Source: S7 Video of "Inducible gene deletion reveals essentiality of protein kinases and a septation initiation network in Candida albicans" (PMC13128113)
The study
The authors use inducible gene deletion in the pathogenic yeast Candida albicans (wild-type reference strain SC5314) to test how much selected protein kinases matter for growth and viability. A gene copy flanked by recombination sites is cut out by the FLP recombinase when cells are passaged overnight in an inducing medium (YCB-BSA-YE), and the cells are then observed.

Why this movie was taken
It concerns orf19.5376, a previously uncharacterized gene predicted to encode a protein kinase. These cells carry a removable wild-type copy plus, at the endogenous locus, a mutated allele (K65R, lysine 65 changed to arginine) designed to be kinase-dead. After induction, only the mutated allele should remain. Induced cells were diluted, placed in a culture dish, covered with a YPD agar pad and kept at 30°C. Single-panel, label-free DIC (transmitted light) images, with no fluorescent marker, were taken every 5 min for 24 h. The clock at lower right reads hours:minutes. No scale bar is visible in the frames supplied.

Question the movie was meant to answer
How do cells left with only the K65R version of this kinase grow, divide and look over 24 h?

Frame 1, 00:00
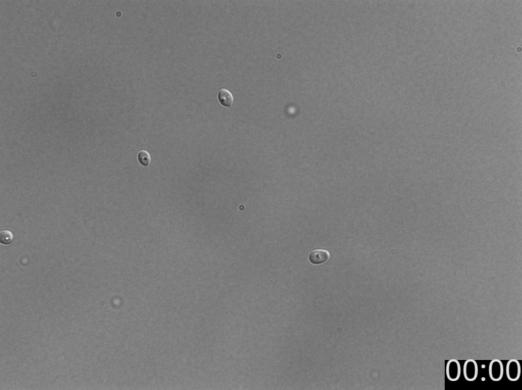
Each oval body is a single Candida albicans yeast cell, a walled cell that multiplies by budding. A G1 cell polarizes actin and secretion to one site, grows a daughter there, passes a nucleus through the neck, then builds a septum and separates. In rich medium at 30°C, wild-type cells typically do this about every 60 to 90 minutes and remain mostly yeast-form. The experiment asks whether this cycle can run when orf19.5376 supplies only the K65R protein. Lysine 65 is probably the conserved ATP-positioning lysine of the kinase domain; arginine there usually blocks phosphate transfer while leaving the protein in place, so a defect would point to catalytic activity. Excision removes the gene but not the kinase already made, so inherited wild-type protein may support early growth until it is diluted or degraded, and an occasional cell may have kept the removable copy.

For now the founders look at rest: four well-separated, smooth-walled cells, one at the field's edge, none with an obvious bud. Each shows a small internal body, perhaps a vacuolar inclusion or lipid droplet. This fits G1 cells emerging from a nutrient-depleted overnight culture, although an arrest caused by kinase loss would look the same. Whether they bud on fresh YPD will begin to separate these possibilities.

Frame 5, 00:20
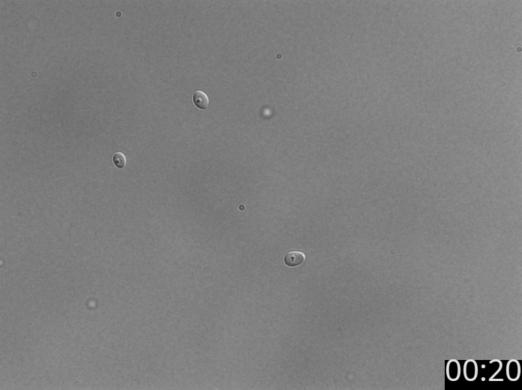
The three founders still in view have not visibly started to bud: each keeps a smooth, unbroken outline with no clear gain in size after 20 minutes on YPD. That is not yet a sign of kinase loss. Yeast leaving a depleted overnight culture usually need a lag to restart nutrient signalling, ribosome production and cell-wall synthesis before they reach the size that commits them to a bud, and wild-type cells could look the same now.

The small body inside each cell changes its outline or position slightly between frames, most clearly in the lower, broader cell. It is probably a granule, perhaps polyphosphate, jostling in the fluid of the vacuole, which would make a vacuolar inclusion likelier than a fixed lipid droplet, though small focus changes could contribute. Such jostling is passive and does not prove the cells are metabolically active. The fourth founder left view because the whole group shifted together, so its fate is unknown.

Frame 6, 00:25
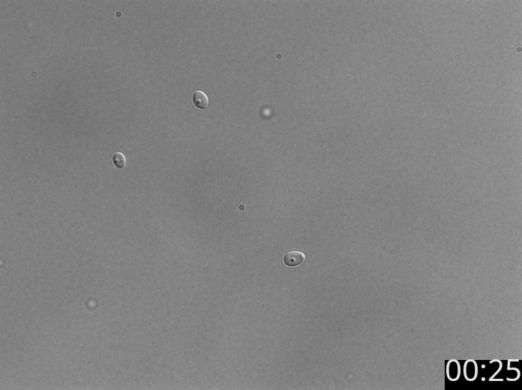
The three founders remain unbudded, with no measurable change in size or outline over these five minutes, so none has visibly passed from G1 into bud growth. At 25 minutes after the clock started this is still within the lag expected of wild-type yeast leaving a depleted culture, and it cannot yet be credited to the K65R protein.

The inclusion in the broadest founder now looks like a compact dot, where five minutes ago it was more irregular, and it stays in roughly the same part of the cell. That fits a granule moving within a confined compartment, probably the vacuole, but a slight focus change would look similar, so it adds little to the earlier reading. All three cells keep a crisp, refractile edge with no sign of lysis or shrinkage, which suggests intact walls and membranes but does not show that the cells can divide.

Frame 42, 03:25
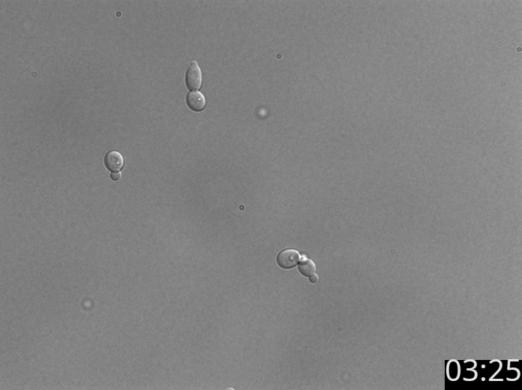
The three founders leave G1 and bud, so their earlier stillness was a lag, not a permanent arrest. Each swells first as biosynthesis restarts; the upper and lower cells have buds by 02:25, while the smallest starts only between 02:55 and 03:25, consistent with a size requirement for commitment. Polarity, secretion and wall building therefore work, though inherited wild-type kinase could still be helping.

The daughters then begin to look unusual. The upper one elongates past its mother's length and its far end narrows to a nipple, either a new bud or continued tip growth. The lower daughter already carries a small bud at its far pole, roughly an hour after it appeared itself. Distal budding is common in *C. albicans*, but prolonged apical growth could also signal a cell-cycle delay, and nuclei and septa cannot be seen here.

A bright, refractile body has appeared at the lower pair's neck. It may be a second bud rising out of focus or material leaking from a failed wall; later growth or shrinkage should decide.

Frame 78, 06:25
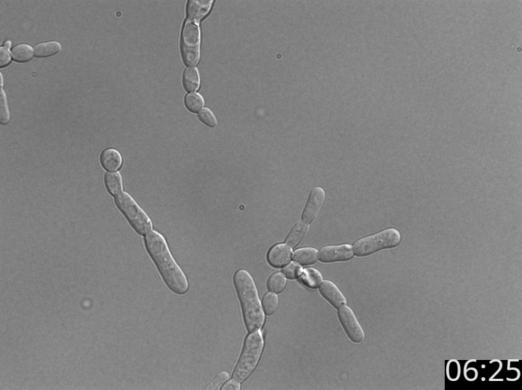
The cells keep proliferating but stay joined and become pseudohyphal: each daughter buds mainly at its far pole, about every 60 to 90 minutes, and constrictions persist at the junctions. The upper nipple was a new bud, and the lower bright body was a second bud, not leakage, since it became a side chain. A similar bright body now sits at another junction and is probably another bud rising out of focus.

Later generations are generally longer and often wider than the founders, so apical growth seems to persist longer before each cycle ends. This would fit gradual dilution of inherited wild-type kinase. Growth under agar can itself promote filamentation, but it is unlikely to be the cause here: in the study's wild-type and control movies the cells at this age still form compact clusters of oval yeast, whereas its full-deletion cells elongate much like these. Failed separation could reflect the pseudohyphal programme or a septation defect.

Budding is uneven. The lower mother starts a third bud by 04:55, the upper mother rebuds only after 05:55, and the left mother has not rebudded. Large vacuoles fill an older segment of the upper chain, as in subapical cells of other *C. albicans* filaments.

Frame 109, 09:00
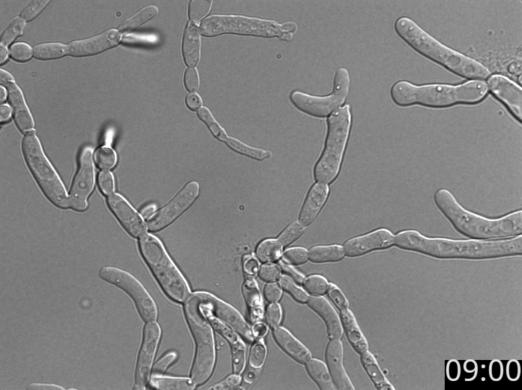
Some cells now die as well as elongate, and death can strike during budding. In a filament that grew in from outside the field, the apical cell beside the lower mother starts a narrow tip bud by 06:50; between 07:05 and 07:10 both shrink into a granular remnant, followed by specks outside the blunt end. This suggests a wall or membrane rupture, perhaps at the bud, where new wall is thinnest.

The upper filament fails on a larger scale. Between 08:20 and 08:25 its side branch's new forked tip crumples, and in the same five minutes the branch, the older segments, the founder and the founder's lower chain all pale, while neighbouring filaments do not change. Turgor lost through open junctions would explain this. One lower-right chain becomes granular and vacuolated by 08:35 and probably died too.

Survivors keep budding, but control of bud number seems to slip: the left filament's apical cell makes two tip buds together by 07:05, and the upward branch's end cell carries two by 09:00. Extra polarity sites, or several nuclei after failed division, could explain this.

The left founder finally rebuds by 08:10. Worse damage in later generations fits dilution of inherited wild-type kinase. Agar alone does not explain the lysis, since wild-type and control cells in the companion movies grow on as intact yeast at this age.

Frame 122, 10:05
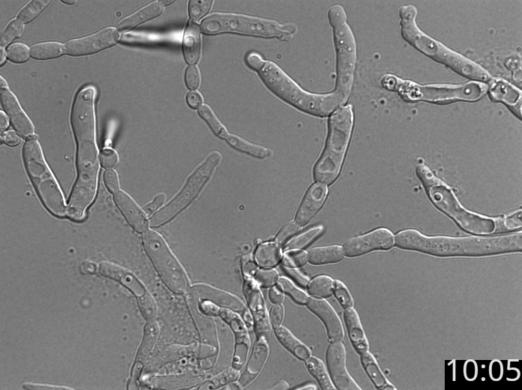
Death now spreads through the colony, and it repeatedly strikes as a cell starts a new bud. The lower cell of the far-right pair has a tip bud by 09:20 and has emptied by 09:25. The curved cell below it narrows at its tip by 09:45 and is a granular shell by 09:50, while a lower-left apical cell pales behind a crumpled tip bud by 09:45. Specks around these tips support the earlier idea of rupture at new wall, probably where turgor exceeds the strength of freshly remodelled wall.

The left filament adds a clue. A bright swelling, a bud or bleb, sits at one junction at 09:45; five minutes later the whole visible chain, from the founder to its side branch, has paled beside spilled granular material. Shared cytoplasm through missing or incomplete septa would explain this, favouring a septation defect. In *C. albicans*, loss of the primary-septum enzyme Chs1 likewise gives chains without septa that later lyse (PMC2271054). Synchrony alone is not proof, because the curved cell on the far side, with no visible link to this chain, fails in the same five minutes.

Survivors still grow: the upward branch's paired buds have become long cells, one now budding at its tip.

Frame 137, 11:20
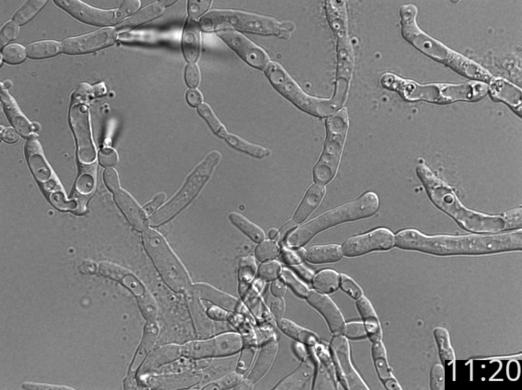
Death now takes down whole connected branches, strengthening the case for incomplete septa. The mother at the base of the upward branch had made two buds together by 10:20, and one was elongating quickly until 10:45. By 10:50 both long arms of the branch, its stem cells and the mother have all paled, the mother has shrunk slightly, and both her buds stop growing; one arm turns granular, with specks beside it. A shared loss of turgor through open junctions would explain so sudden a change; a focus shift would not, because a neighbouring long bud keeps its contrast and keeps lengthening.

Tip budding again precedes collapse. The left V-shaped chain makes a tip bud by 10:40; by 10:45 this has crumpled, cytoplasm has pulled away from the apical wall, and the adjoining cell is vacuolated. A newly arrived lower-right filament, still smooth at 11:05, is granular by 11:10.

Growth persists elsewhere: a lower chain pushes out a side bud by 11:10. Polarity and wall synthesis therefore still operate, and the weakness probably lies in wall integrity and septation.

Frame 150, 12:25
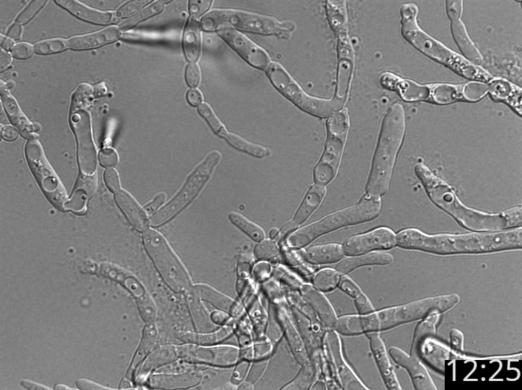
The surviving cells keep polarizing and dividing quickly, so making a tip bud is risky for this lineage but not always fatal. Beside the central mother, one long cell narrows to a point by 11:30, swells into a bud by 11:40, and by 12:25 this daughter has grown to nearly its parent's length. Two refractile spots sit at its neck from 11:50 but no collapse follows. They could be wall material or vacuole fragments. The side bud from the lower chain becomes a long cell with its own tip nipple by 12:25, only about 75 minutes after it appeared. That near-normal pace argues against a general slowing of growth, though nuclear division is unseen.

A slender new side branch emerges behind the rounded cell from 11:40, so some older segments can still bud.

Meanwhile, cells in the lower cluster turn pale and granular around 11:30, probably another rupture, though overlap and focus obscure it. The earlier dead branches show no regrowth. Which cells survive a bud may depend on chance wall defects or uneven residual wild-type kinase.

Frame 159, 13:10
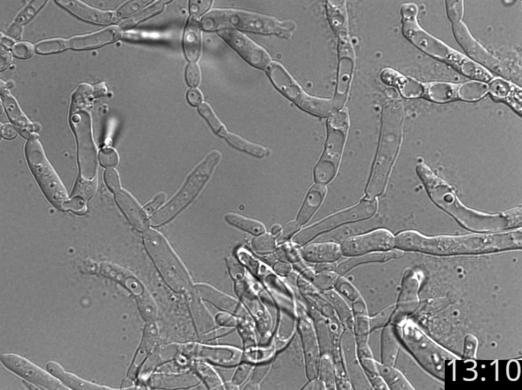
The two cells singled out as survivors at 12:25 now collapse, so rapid growth only postponed death. The lower chain's long side cell still holds a rounded tip bud at 12:35; by 12:40 it is a narrow, pale shell beside spilled granular material, and several cells in the cluster behind it deflate in the same five minutes. Such a sudden loss fits rupture at the growing tip draining joined cells, although overlap hides which are connected.

The long daughter beside the central mother and its parent stay full until 13:05, with vacuole-like bodies becoming clearer near their neck, then both narrow and pale by 13:10, with debris around the daughter's tip. Their joint deflation again suggests an unsealed septum. The already pale mother keeps its rounded outline. The rounded cell and its slender branch also pale, after that branch's tip changes shape from 12:50.

Polarized growth still works elsewhere: a lower-right chain's upright cell enlarges and has a nipple by 12:55, and filaments lengthen at the lower left. The failure therefore still looks like one of wall integrity and septation, not growth arrest.

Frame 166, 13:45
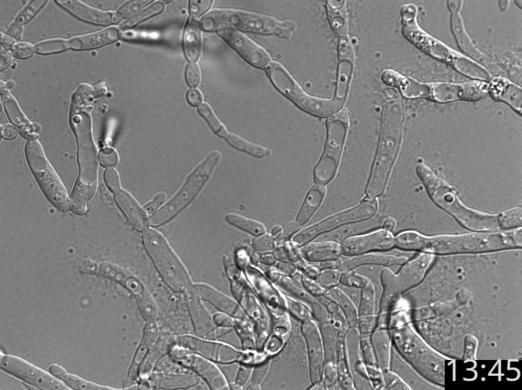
The surviving cells still establish new growth sites, and one grows very fast. At the lower right, in a chain that grew in from beyond the field so that its ancestry is unknown, the upright cell's bright tip swells by 13:20 into a bud that lengthens toward the neighbouring chain and nearly reaches it by 13:45. The parent's other corner stays as a blunt shoulder, making a broad Y with little neck constriction. One polarity site probably outcompeted another for Cdc42 and secretion, though off-centre budding beside the old apex could look the same. The wide base may also reflect poor organization at the neck, where a septin ring normally forms, but septins are not seen here.

The horizontal chain makes a side bud beside a junction from about 13:35, so its segments can re-enter budding. Neither new bud has burst yet, but earlier survivors collapsed later in growth.

In the upper-right chains, which emptied around 09:25, vacuoles are failing one segment at a time: the segment beside the junction turns granular between 13:35 and 13:45, while its neighbours keep smooth, rounded vacuoles. Vacuoles can thus outlast the collapse of their cells by hours, so a clear vacuole is weak evidence of life. The emptied branches show no regrowth.

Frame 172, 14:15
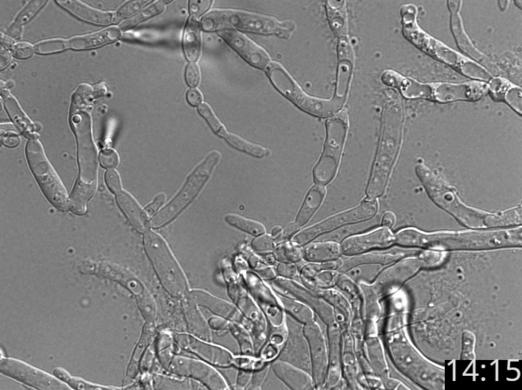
The living filaments keep polarizing growth for these 30 minutes, and I see no clear new rupture among the fast-growing lower-right cells. The arm of the Y-shaped cell meets the neighbouring chain, then its end brightens from about 14:00 and by 14:15 is a rounded bulb beyond a slight waist. This is probably a new bud lifting out of focus, under an hour after the arm emerged. A tip ballooning against an obstacle, or a weak wall yielding to turgor, could look similar; later narrowing or bursting would separate these.

A bright body also grows at the junction below the Y cell from 14:00, probably another bud rising there. Beside it, the thick curved filament extends its apex and seems to press the upright stem aside. The horizontal chain's side bud enlarges only slowly, so growth is uneven even among survivors. Emptied branches still show no regrowth, consistent with irreversible death.

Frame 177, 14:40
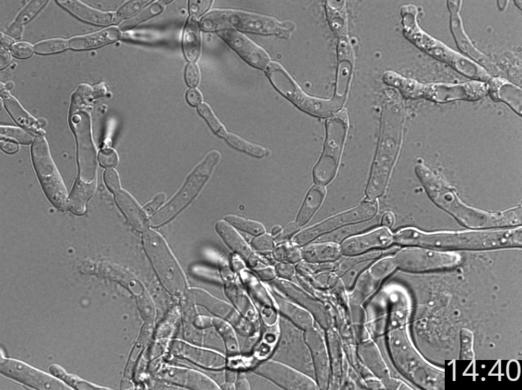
The living filaments still polarize growth strongly. The bulb on the Y-shaped cell elongates within 25 minutes into a full daughter beyond a persistent waist, so it was a bud rather than a weak wall ballooning. Its parent now shows a large, smooth compartment behind the waist, probably a vacuole; filling older cells with vacuole while cytoplasm concentrates in the growing cell is typical of *C. albicans* filaments. In the central cluster another finger-like cell appears beside the short side cell by 14:20 and soon matches its length, while two out-of-focus tips push outward below it. At the lower left a bright, upright finger lengthens and comes to lie flatter by 14:40, so growth persists there too.

Death continues alongside this growth. The packed chains between the cluster and the Y cell lose their rounded outlines from about 14:25 and become narrow and crumpled. Turgor loss fits best, although pressure from growing neighbours could add to the distortion. The long-emptied upper-right chain loses most of its remaining smooth vacuoles between 14:25 and 14:40, about five hours after its cells collapsed. The Y cell's daughter remains full despite this nearby collapse, so failure is probably confined to individual chains rather than reflecting a colony-wide stress.

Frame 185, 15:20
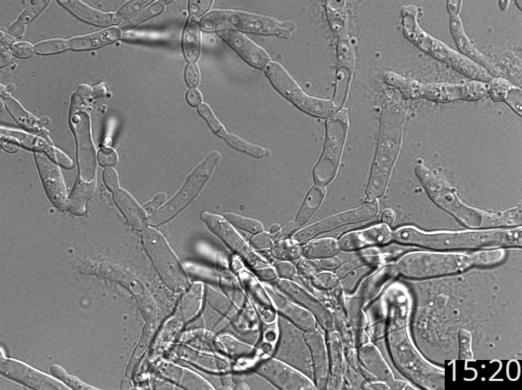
The surviving Y-shaped lineage starts another round of growth, apparently at two sites. Its daughter brightens at the tip by 15:05 and carries a slender, elongated bud by 15:20, about an hour after the daughter itself emerged. A bright, out-of-focus body also rises near the waist behind it and reaches the horizontal chain by 15:15. This is probably a bud from the parent, re-entering budding while still attached, rather than a second site within one cell. It hides the parent's smooth compartment, so that vacuole's fate is unclear. Neither growth has burst so far.

The central finger-like cell keeps elongating, then tapers to a narrow tip at 15:20. In this lineage that can precede either a bud or collapse. Below it, an arched cell pushes its rounded tip against the lower-left cell by 15:00 and bends more sharply by 15:15, while keeping a full outline; it is probably buckling as it grows against an obstacle, not losing turgor. A bright profile, probably a bud, swells at its bend from about 15:05, while a neighbouring cell and one at the left edge extend. The cell cycle therefore still turns quickly in survivors, and long-emptied branches show no regrowth.

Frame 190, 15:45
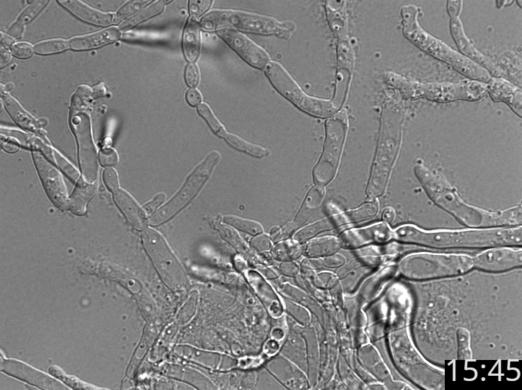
A large part of the central cluster dies almost at once, between 15:25 and 15:30. The tapered finger-like cell, still full at 15:25, becomes a shrunken, granular shell, so its narrow tip preceded collapse. Over the same five minutes the smooth cells below it and the broad lower-left cell deflate, and granular material spreads between them. Such synchrony fits rupture at one point draining a branch through unsealed septa, although overlap hides whether all these cells are connected. The neighbouring curved chain keeps its bright outline and rounded vacuoles, which argues against a focus change or a general insult.

The Y lineage grows on. The body rising near its waist lengthens into a finger that crosses the horizontal chain by 15:35 and keeps extending, so it was a bud. The Y cell's daughter also lengthens its tip bud, while a large oval compartment, probably a vacuole, becomes clear behind it. Tip growth and vacuole expansion therefore still work in cells that have not yet ruptured.

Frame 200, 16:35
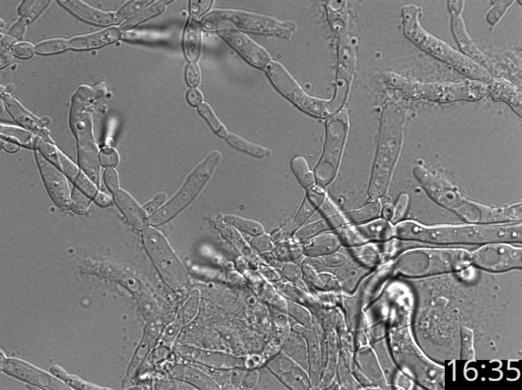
The Y-shaped lineage enters another round of budding at several sites while still attached. The finger from near its waist stops being a smooth tip and carries a small round bud by 16:20, roughly 75 minutes after the finger emerged. By 16:35 that bud is an elongated daughter beyond a clear constriction. A bright body also grows at the far junction of the Y cell's daughter from 16:20, probably a bud rising out of focus, and another seems to emerge at the Y cell's blunt shoulder, although crumpled neighbours obscure it. Older cells holding large vacuoles are therefore re-entering budding. A slender finger appears beside the horizontal chain's stalled side bud, but its parent is hidden.

The curved chain spared earlier now collapses. Its bright outline and rounded vacuoles persist at 16:10 and are lost by 16:20, with all its segments paling together. This again fits turgor loss through unsealed septa, and its roughly 45-minute delay after the neighbouring collapse suggests death is set chain by chain. At the left, a living filament elongates across emptied cells.

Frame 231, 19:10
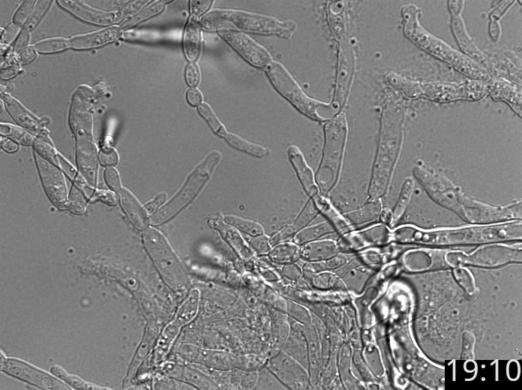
The surviving Y-shaped lineage stops growing abruptly at 17:00, in the middle of a burst of budding. Until 16:55 the daughter above the horizontal chain and the slender finger beside it lengthen steadily, and the bright body at the far junction proves to be a bud that becomes a finger. Between 16:55 and 17:00 the daughter's tip pulls back, the chains that had been pushed steadily aside reverse direction, and outlines pale, without spilled material. A sudden partial loss of turgor fits this better than gradual exhaustion. The far finger adds only a small terminal knob, and nothing in the lineage lengthens after about 17:30.

The left filament recoils in the same five minutes: its new tip bud shrinks, creeps forward again until about 17:55, then shrinks back by 18:05 as the filament narrows. Some cells can therefore partly restore turgor after a leak. Emptied cells nearby do not change, so this is no focus shift, but two filaments without a visible link failing together leaves coincidence or a shared disturbance possible.

The vacuole in the Y cell's daughter stays outlined, and a second one is clear near the bud by 17:50. This need not mean the cell is healthy, since vacuoles persisted for hours in ruptured chains. A lower-left chain that had extended becomes crumpled by 19:10.

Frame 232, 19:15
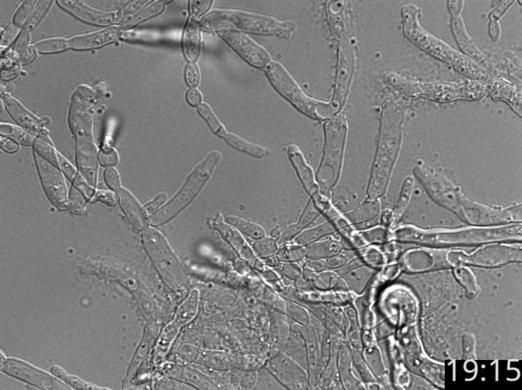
The thick curved filament beside the Y cell's stem changes state abruptly, while distant parts of the colony hardly move. At 19:10 its apex held bright, lumpy contents. Five minutes later the apex is a rounded bulb with a smooth, refractile rim, a finely granular interior on one side and a crease running into it. The chains around it spring by a small distance in the same interval, as if a pressure on them had been released. This is too fast for tip growth and probably reflects a drop in turgor, with the protoplast or a vacuole rearranging inside the wall. A bud tilting out of focus remains possible, and the cell has not clearly emptied.

The bulb's flank now lies against the adjacent stem, which looks narrower and no longer shows its oval vacuole. Vacuole loss, changed compression or a local height shift could each explain that. Older segments behind the crossing finger also lose outline contrast, perhaps for the same reason. The Y cell's daughter keeps its large vacuole and its finger has not lengthened, so its growth has not resumed.

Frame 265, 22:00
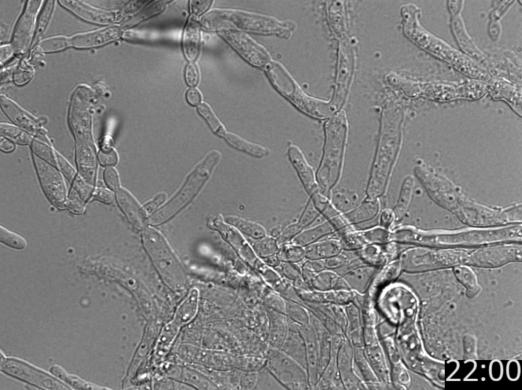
The Y-shaped lineage, which has not resumed growth, now loses its vacuoles. Its daughter's vacuoles first change size and shape, with the one by the waist smaller and rounder at 19:40 and broad again by 20:40. After 21:05 that vacuole shrinks and fades, leaving only a faint, irregular trace in a pale, granular cell at 22:00. The cell's outline largely holds and its side finger never lengthens. The vacuolar membrane is probably breaking down hours after the cell stopped growing, much as vacuoles outlasted the collapse of the upper-right chain; this may be decay of a dying cell rather than the cause of its death. The finger crossing the horizontal chain also pales and loses its clear compartments, perhaps through shared cytoplasm.

The thick filament's bulb keeps its rim and size while bright globules, possibly lipid or condensed cytoplasm, rearrange inside. That makes a growing tip or new bud unlikely.

Growth has not ended everywhere: smooth filaments extend at the upper left from about 21:05, and another tip enters from the left by 22:00. General nutrient exhaustion is therefore unlikely, though local depletion remains possible. These newcomers may be late survivors or cells that kept the removable copy.

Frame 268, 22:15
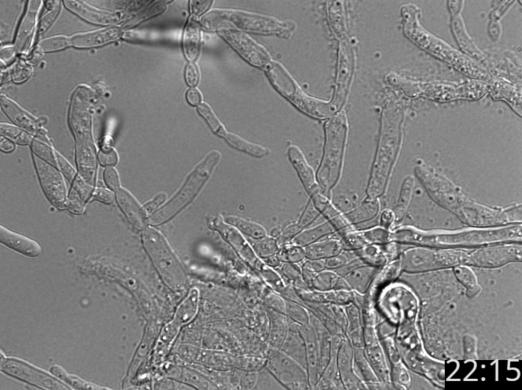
The newcomer at the left edge is the clearest sign of active growth. Its smooth, rounded tip advances steadily by nearly one cell width in 15 minutes, with granules visible behind the apex. Polarized secretion and wall synthesis therefore still operate, and its wall is holding against turgor so far. Its history lies outside the field, so it could be a late survivor or a cell that kept the removable wild-type copy. Another cell at the upper-left edge becomes a brighter, rounder profile, through swelling, budding or a rise out of focus.

The Y cell's daughter does not recover. Its faint vacuolar trace rounds into a small ring, so some vacuolar membrane probably remains even as the compartment breaks down. In the thick filament's bulb, bright globules shift while the rim stays fixed, which passive movement could explain. The emptied branches beside the newcomer show no regrowth.

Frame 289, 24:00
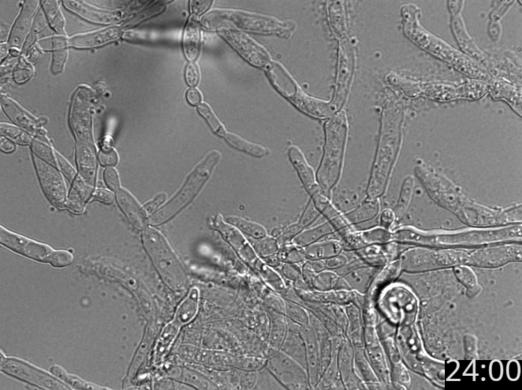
The last growing cells now fail in mid-growth too. The left-edge newcomer starts a tip bud by 22:45, and this swells until 22:55; five minutes later the tip has sprung back by about half a cell width and the cell has narrowed and paled. Over the next hour it partly refills and a large vacuole appears, but the tip never passes its earlier position. This looks like a sudden leak with partial recovery, not quiet arrest. A smooth filament pushes down from the upper left from about 22:20 to 23:40; by 23:45 its tip has shrunk back and turned granular, and the bright cells beside it have paled. Emptied cells nearby look unchanged, so shared turgor loss fits better than a focus shift, and retention of the wild-type copy now looks less likely here.

The vacuolar trace in the Y cell's daughter disappears. Globules in the thick filament become fewer and rounder, probably lipid coalescing passively.

Over 24 hours, these cells bud, stay joined, elongate and mostly die. The study's full-deletion cells follow the same course, while its wild-type and control cells fill the field as yeast by about 10 hours. This suggests K65R cannot sustain wall integrity or septation once inherited wild-type kinase dwindles, provided the mutant protein is made.

